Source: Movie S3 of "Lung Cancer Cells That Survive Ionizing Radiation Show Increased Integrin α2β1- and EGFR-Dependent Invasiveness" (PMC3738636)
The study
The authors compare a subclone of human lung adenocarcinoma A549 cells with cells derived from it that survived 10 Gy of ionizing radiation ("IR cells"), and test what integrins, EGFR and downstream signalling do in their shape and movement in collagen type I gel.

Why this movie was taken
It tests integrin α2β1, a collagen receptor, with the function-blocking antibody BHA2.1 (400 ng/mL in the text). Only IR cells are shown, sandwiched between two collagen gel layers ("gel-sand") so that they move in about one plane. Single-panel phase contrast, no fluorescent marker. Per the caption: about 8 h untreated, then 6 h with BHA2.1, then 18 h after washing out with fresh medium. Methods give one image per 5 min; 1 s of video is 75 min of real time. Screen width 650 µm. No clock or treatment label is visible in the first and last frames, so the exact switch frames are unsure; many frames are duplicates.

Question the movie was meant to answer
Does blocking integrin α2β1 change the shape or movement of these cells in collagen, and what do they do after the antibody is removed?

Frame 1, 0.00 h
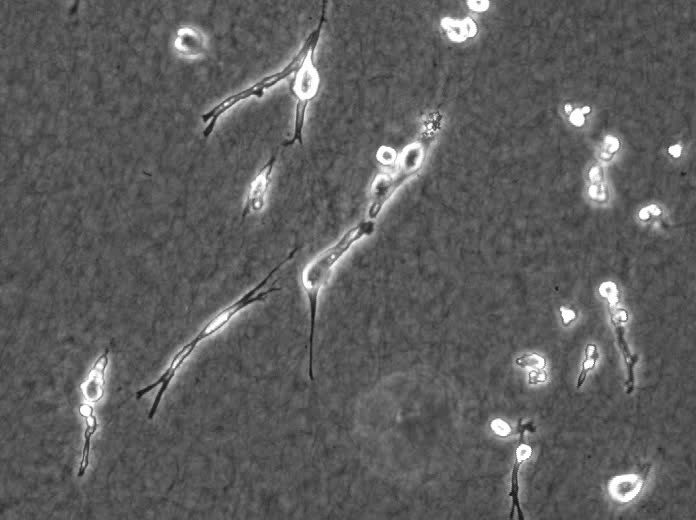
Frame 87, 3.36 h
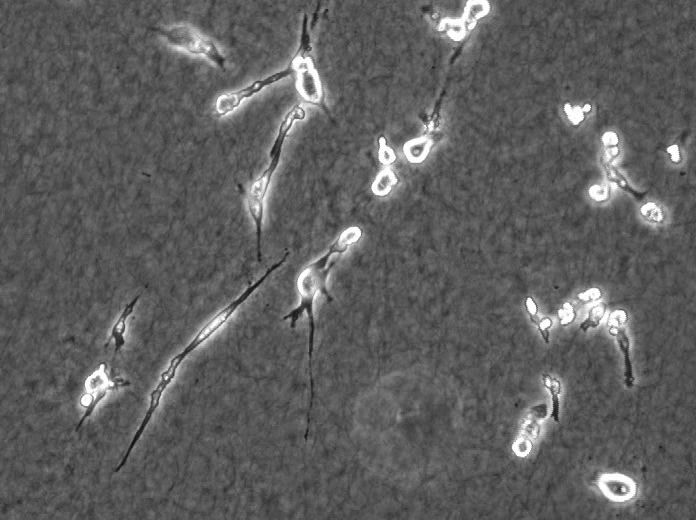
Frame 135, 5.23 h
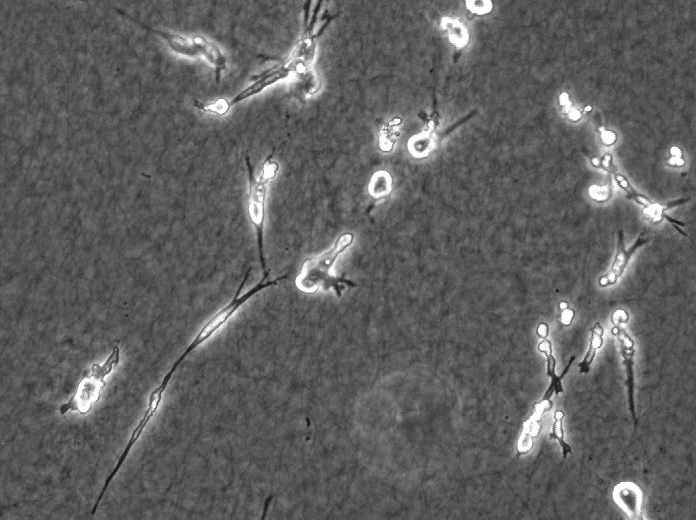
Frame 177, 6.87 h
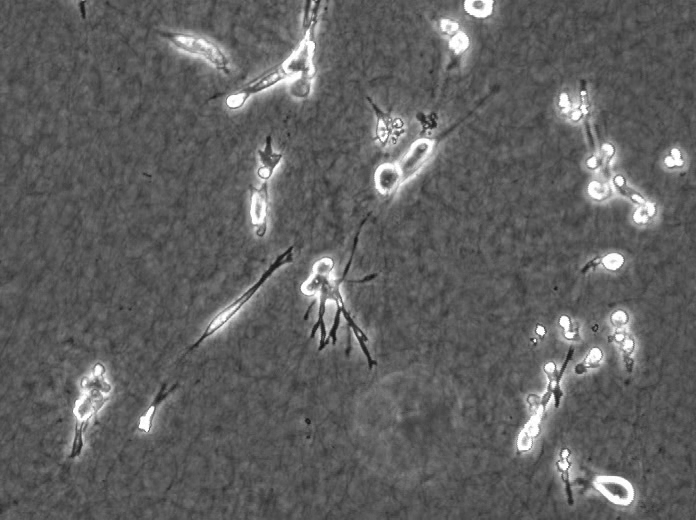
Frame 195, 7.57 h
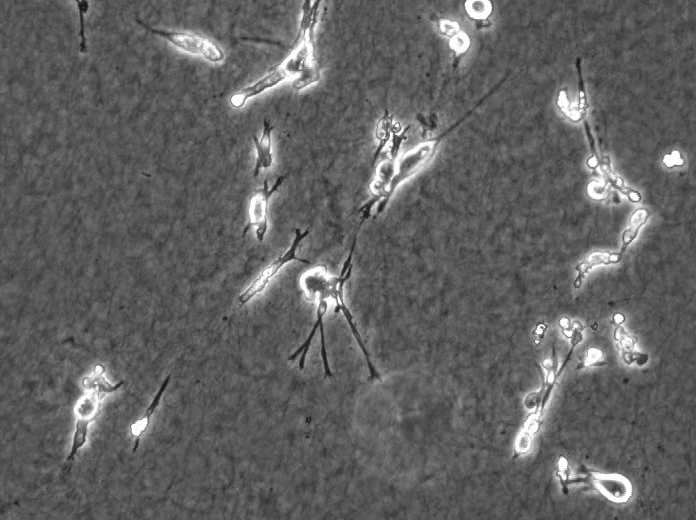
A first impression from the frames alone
The central cell rebuilds a long arm along nearly the path it lost about 20 h earlier. Seen: from 0 to about 3.6 h the central cell holds a long straight process below its body. The process is lost by about 4.6 h and leaves a small dark remnant near its old tip. The cell then fans out in other directions, is compacted by BHA2.1, and stays mostly compact for about 8 h of washout. From about 22.8 to 27 h it grows a new long process with almost the same orientation, offset by only about 10 µm by eye and ending near the old tip region. Established: traction can align and stiffen collagen, and aligned fibres guide protrusion. Inference: the gel, or a membrane or matrix trail, may keep a memory that outlasts integrin blockade, so recovery follows the earlier path. A fixed exit site on the cell or a pre-existing fibre could give the same result. The notes treat the two processes as unrelated.

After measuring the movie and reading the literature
A leaving cell retraces an arm's old path
About 20 hours after a cancer-cell cluster in collagen lost a long thin arm, and after a collagen receptor had been blocked and released, one cell left the cluster along almost the same line, but only 5 of 19 lost arm segments in the field were covered again, not clearly more than chance.

What speaks against a general claim comes first. Of 19 straight process segments that were present before the block and empty during it, 5 were covered again after washout, with 2.35 expected from shifted copies (P = 0.06; two of the five are on the same arm). Mean coverage was higher than expected (0.40 vs 0.27, P = 0.027), but segments are not independent. Path reuse across this field is therefore suggestive and not established. While empty, the central line was no darker than about a tenth of random lines.

The single event is real. The central cluster holds a long thin process below it that is lost at about 4.5 h and leaves dark beads along its line. The field jumps at each title card, in total by about 8-9 px vertically and 13-14 px sideways. Correcting this removes most of the reader's 10 µm offset. From frame 625 to 697 the late structure lies within a median 1-2 µm of the old line, also when the search window is wide. The line was 0-1% occupied in frames 241-560, so the arm was truly gone.

The late structure is not a rebuilt arm. It starts as a forked front 5-6 px off the line, carries a bright body down, and at frames 697-711 releases its tail and becomes a separate cell near the old tip.

Around this cluster, 3 of 7 distinct old arms were fully covered later: this one, a left fan arm and an upper-right arm. The other four were not. The upper-right arm joins two clusters, so reuse there may be geometry. I had first called the fan arms mostly not retraced; one of them was.

Cause is untested. A fibre that was there before, fibres pulled straight by the first arm, residue, or a taut tail from the same exit would all fit. The front passed beside the beads first. In the siAG control a weak pixel excess exists without antibody, with no long arm retraced; siα2 cells make too few arms to test.

The paper reports only reversible retraction. Fig. 3B boxes this cluster in other states, and Figure S1B shows only growth. Path memory by footprints is published, nearest in PMC8257581 on patterned surfaces, with membranous tracks and self-aligned fibres close by. What is left as new is one retraced line across an integrin block. A test would image collagen and membrane from before the first arm, and cut the empty line before washout.

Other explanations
1. Same exit plus chance. For: 4.1% of directions from the same pivot reach 80% overlap, 2.6% with varied pivots; with about 7 arms, roughly 15-25% for one match (inference). For the long upper segment of the down arm itself (73 µm), 7% of shifted copies cover as well. Against: none of the rotated copies matched the down or upper-right arms.
2. Taut tail between exit and anchor. For: offset fell from 5.5-6.5 px to 1 px as the body moved down and the tail thinned. Against: the lower anchor also lies near the old tip.
3. Pre-existing fibre. Cannot be excluded. Field-wide anisotropy alone is countered by the shift tests, which keep direction.
4. Membrane residue. For: beads persist. Against: the front passed about 10 px beside them first.
5. Thin living arm never lost. Against: 0-1% occupancy in frames 241-560.
6. Drift artefact. Rejected: registration improves the match.

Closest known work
Nearest: PMC8257581 (opened in passages), d'Alessandro 2021: cells on 1D and 2D micropatterns leave long-lived footprints and retrieve their path. Same: an earlier path steers later movement. Differs: patterned surfaces, no integrin block and washout, and a demonstrated footprint, which is missing here.
PMC10431708 (opened in passages): fibroblasts leave membranous tracks, also in 3D collagen, that guide cancer cells as a spatial memory; β5- and not β1-dependent.
PMC8956187 (opened in passages): single cells align collagen and reinforce their own direction; no return after a vacant gap.
PMC5206731 (opening of abstract only): lung cancer cells remodel collagen.
Left as new: one retraced line in collagen across an α2β1 block and washout, found in none of the papers retrieved.

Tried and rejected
A check failed and a check gave no output; both were redone (6, 11). Whole-row tracing in a check jumped to background; the ±15 px limit in a check was then checked with about ±40 px (38). Visible vacant track: not significant (15). "All arms are retraced": rejected (16, 38, 39). "Fan arms mostly not retraced", from rough hand coordinates (35): corrected after snapping lines to the arms (38); 195_a and 195_b became the same arm. Diagonal and 195_d arms had 34% and 21% of pixels occupied in the block, so they are weaker tests (38). Siα2 could not be tested (19). In siAG, several vacated arms were not retraced and most tiles showed no significant excess (34).

